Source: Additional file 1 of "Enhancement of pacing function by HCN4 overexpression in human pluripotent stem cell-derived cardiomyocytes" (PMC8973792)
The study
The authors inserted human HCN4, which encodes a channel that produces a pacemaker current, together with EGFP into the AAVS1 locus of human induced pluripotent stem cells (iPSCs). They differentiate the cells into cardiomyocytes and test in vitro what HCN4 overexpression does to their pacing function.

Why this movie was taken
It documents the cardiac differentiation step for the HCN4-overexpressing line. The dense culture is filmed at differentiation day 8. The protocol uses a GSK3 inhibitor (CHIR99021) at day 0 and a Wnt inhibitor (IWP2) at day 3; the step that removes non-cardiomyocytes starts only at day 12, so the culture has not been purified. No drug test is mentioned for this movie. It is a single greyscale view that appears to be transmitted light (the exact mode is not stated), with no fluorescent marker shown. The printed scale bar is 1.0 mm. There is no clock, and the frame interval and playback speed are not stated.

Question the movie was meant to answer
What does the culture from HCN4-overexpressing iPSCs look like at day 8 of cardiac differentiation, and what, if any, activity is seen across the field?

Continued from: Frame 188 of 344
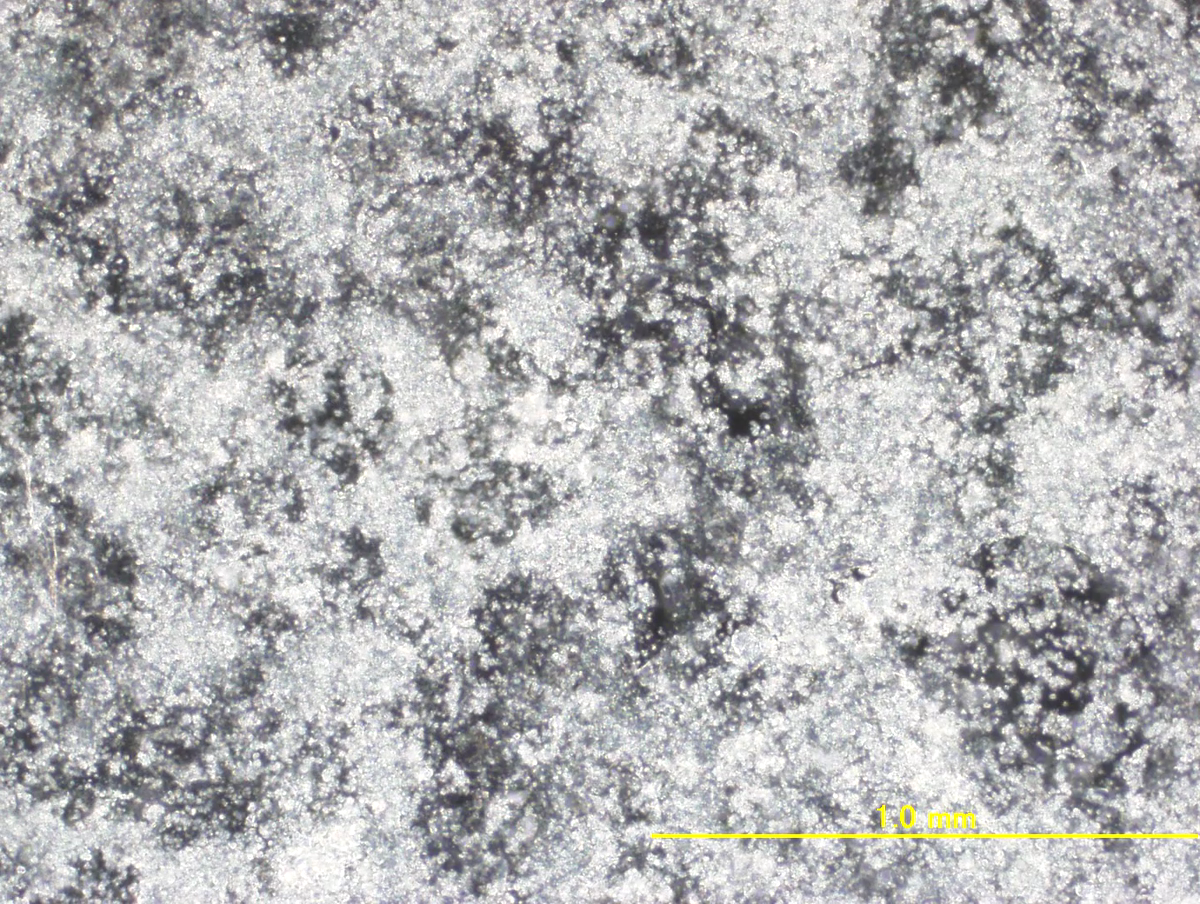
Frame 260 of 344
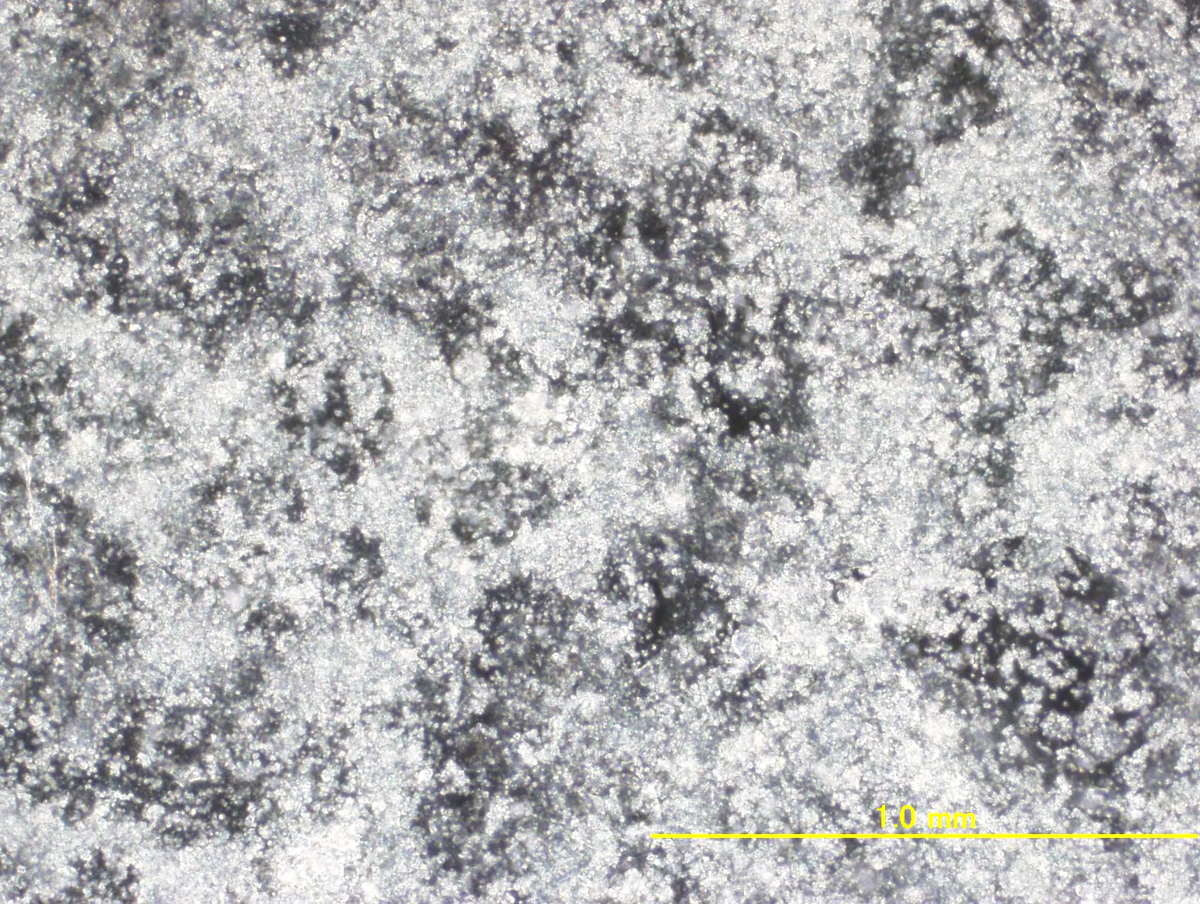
The culture adds about three more cycles since frame 188, still 23 to 24 frames apart, and the moving masses again finish almost where they started. The steady period across many beats favours one dominant rhythm over chance twitches by scattered cells.

The regions share the period but not the moment. Cells turn progressively later from one edge of the field to the opposite edge, adding up to roughly one whole cycle over about 1.5 mm. If that lag is biological, excitation or pulling spreads slowly across the sheet, as poor coupling in a mixed, immature culture might cause. The way a camera reads its image line by line can mimic such a lag, so I would not call it a conduction wave.

The wider gaps in the large thin patch are not a contraction. They opened gradually through the interval as rounded bodies crept apart, and the patch does not resemble its frame 143 state. The surrounding tissue has not been visibly remodelled by the beating.

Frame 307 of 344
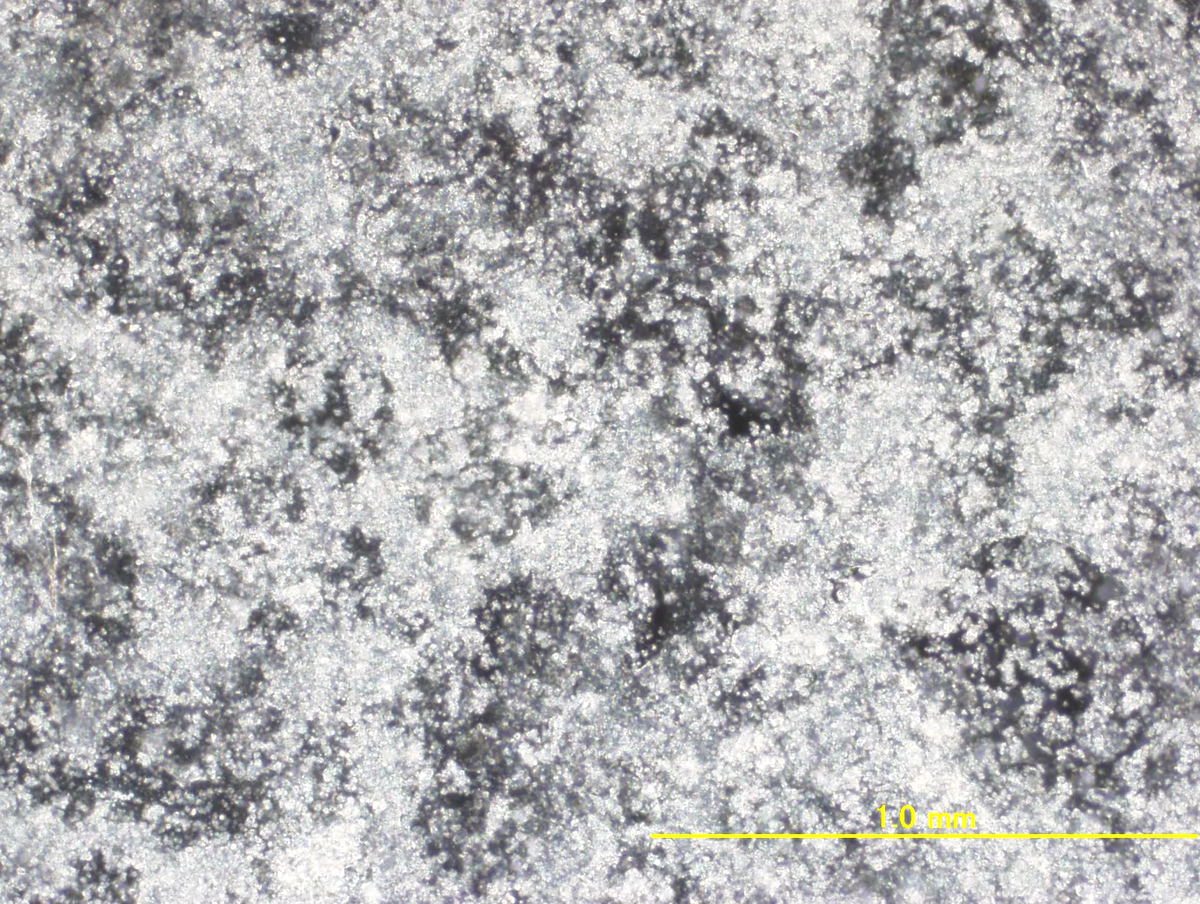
The culture completes about two more cycles since frame 260, and the tissue comes back so closely that this frame shows little displacement. The mass between the fibre and the middle still swings through about 8 µm between these two moments, and cells beside the fibre still move out and back by 2 to 3 µm. The beating therefore remains elastic and leaves the sheet's arrangement unchanged.

Cell attachment and cell content probably decide how much each region moves. The thick masses swing most, while the dark mid-field strip remains fixed to within a fraction of a micrometre; it may hold few cardiomyocytes, or be anchored firmly. Gaps in the large patch stay open, and a blurred pale body has slid over one upper gap, again by slow creep. Such bodies seem to lie above the focal plane and tell us about loose material, not about force. The rhythm holds its interval without any visible intervention, which fits automaticity, but intrinsic pacing and HCN4 current would look the same here.

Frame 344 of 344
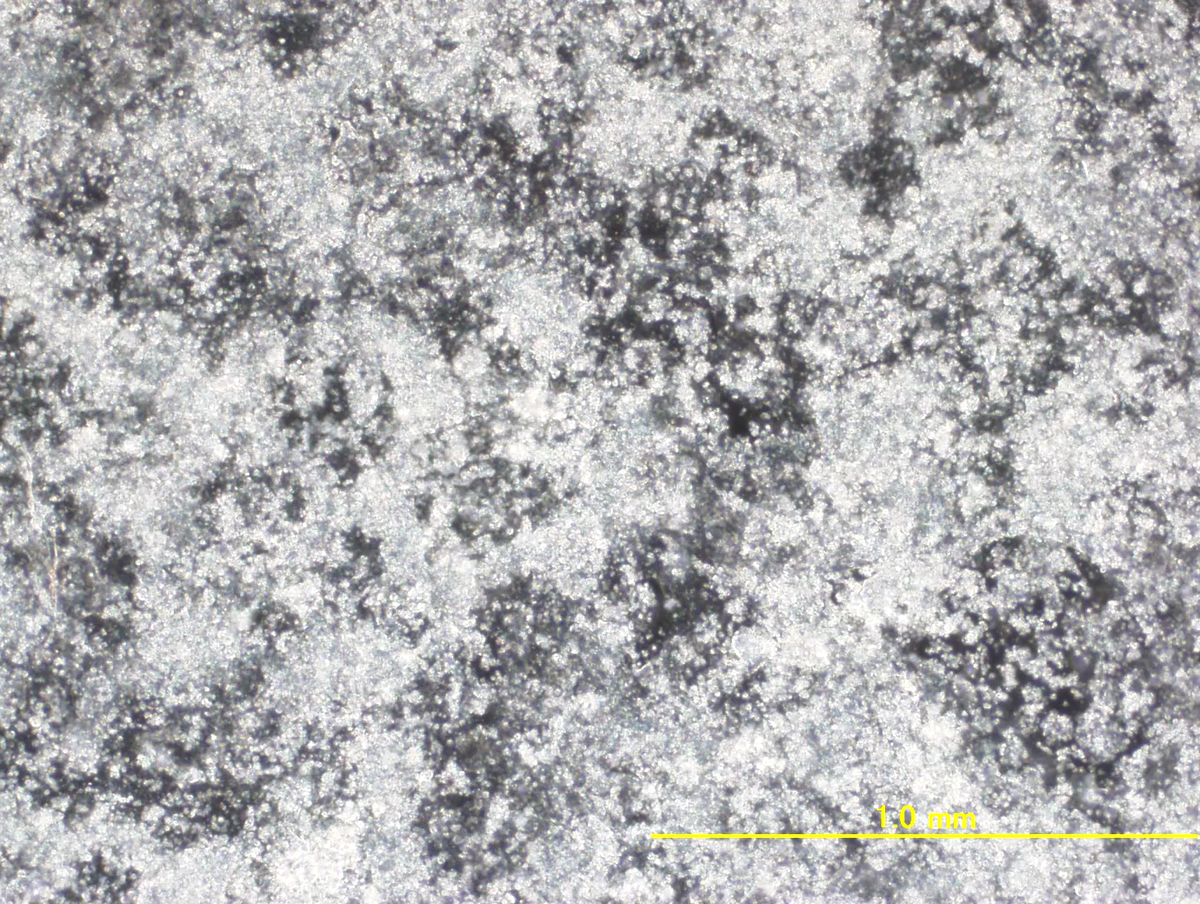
The culture is still beating at the end, in its usual rhythm, and this frame catches it in mid-swing. The mass between the fibre and the middle stands about 7 µm from its frame 307 position, and the narrowing and reopening of a small gap there is one visible result. The mass farther along the fibre's side is displaced by a similar amount in the opposite direction, so the regions remain out of step. Rounded cells in the large thin patch have only crept a little, and the dark mid-field strip has not moved.

The interval between beats has stayed at 23 to 24 frames, with no sign of slowing or weakening. Cardiomyocytes probably drive this by repeated calcium entry, shortening and relaxation, carrying the unpurified cover with them.

At day 8 this dense, mixed culture thus shows regular, reversible movement over most of its area, best explained by spontaneous beating. That fits early cardiac differentiation in general; HCN4's contribution needs a control line of the same age and electrical recordings.

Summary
The culture is a crowded, unpurified day-8 sheet that moves rhythmically over most of its area, most simply because cardiomyocytes in it beat spontaneously. Such cells depolarise, admit calcium, shorten their sarcomeres and relax as calcium is cleared; HCN4 current should speed the return to threshold between beats.

The movement is present from the first frames. Dense masses on the fibre's side swing through about 8 µm, cells beside the fibre through about 3 µm and cells in the corner farthest from it through about 5 µm, returning each time to nearly the same place. From about frame 60 the cycle repeats every 23 to 24 frames without slowing or weakening; before that the recording holds images unevenly. Frames 71, 143, 188, 260 and 307 lie close to whole cycles apart, so they look deceptively still. Each image is held for about five frames, giving only about five samples per beat.

The dark strip at mid-field and the centre of the large thin patch do not take part. Gaps in that patch change slowly as loose, partly blurred bodies creep over it, not by pull and recoil.

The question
The movie answers this largely. The HCN4-overexpressing culture at day 8 is a dense, uneven sheet of granular masses and thinner patches, covered with rounded, probably loose or dying cells. About nine tenths of the field shows small, regular, reversible movement with one shared period. Because some zones stay still while neighbours move by micrometres, shaking of the whole view cannot explain it. Beating at this age is expected: in a related CHIR99021-based protocol, contractions were first seen at day 7 and were easily visible from day 8 (PMC6831300). The movie does not give a rate in seconds, cardiomyocyte identity or any effect of HCN4, because timing, markers and a day-8 control line are missing.

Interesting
First, the rhythm is strikingly even across the field, which suggests one dominant pacemaker or well-coupled regions. I am confident of the regularity, less of its source. In the paper's day-27 movies the HCN4 culture repeats about every 35 frames and the non-overexpressing one about every 95, but magnification, age and perhaps recording rate differ, so this is only a hint. Parental cells filmed at day 8 at a known frame rate, and an HCN4 blocker such as ivabradine, would test whether HCN4 sets the rate.

Second, regions turn progressively later from one edge of the field to the opposite edge, about one cycle over roughly 1.5 mm. If playback were ordinary 30-frame video, that would be about 2 mm per second, whereas older paced sheets conduct at 0.19 to 0.26 m per second (PMC7511828). Very poor coupling could slow the spread, but the lag runs almost exactly along the image's own axis, so line-by-line camera readout of a faster, undersampled movement is a serious alternative. The day-27 movies show no such lag, which argues against a slow readout only if the same camera settings were used. I have low confidence in a true wave; fast calcium imaging with the dish rotated by 90 degrees would decide.

Third, still zones lie directly beside strongly moving ones. They may hold few cardiomyocytes or be anchored firmly, and the loose bodies over them make surface appearance a poor guide to force. I am confident of the contrast, not of its cause. A gentle wash and refilming, then cardiac troponin T staining of the same field, would test it.

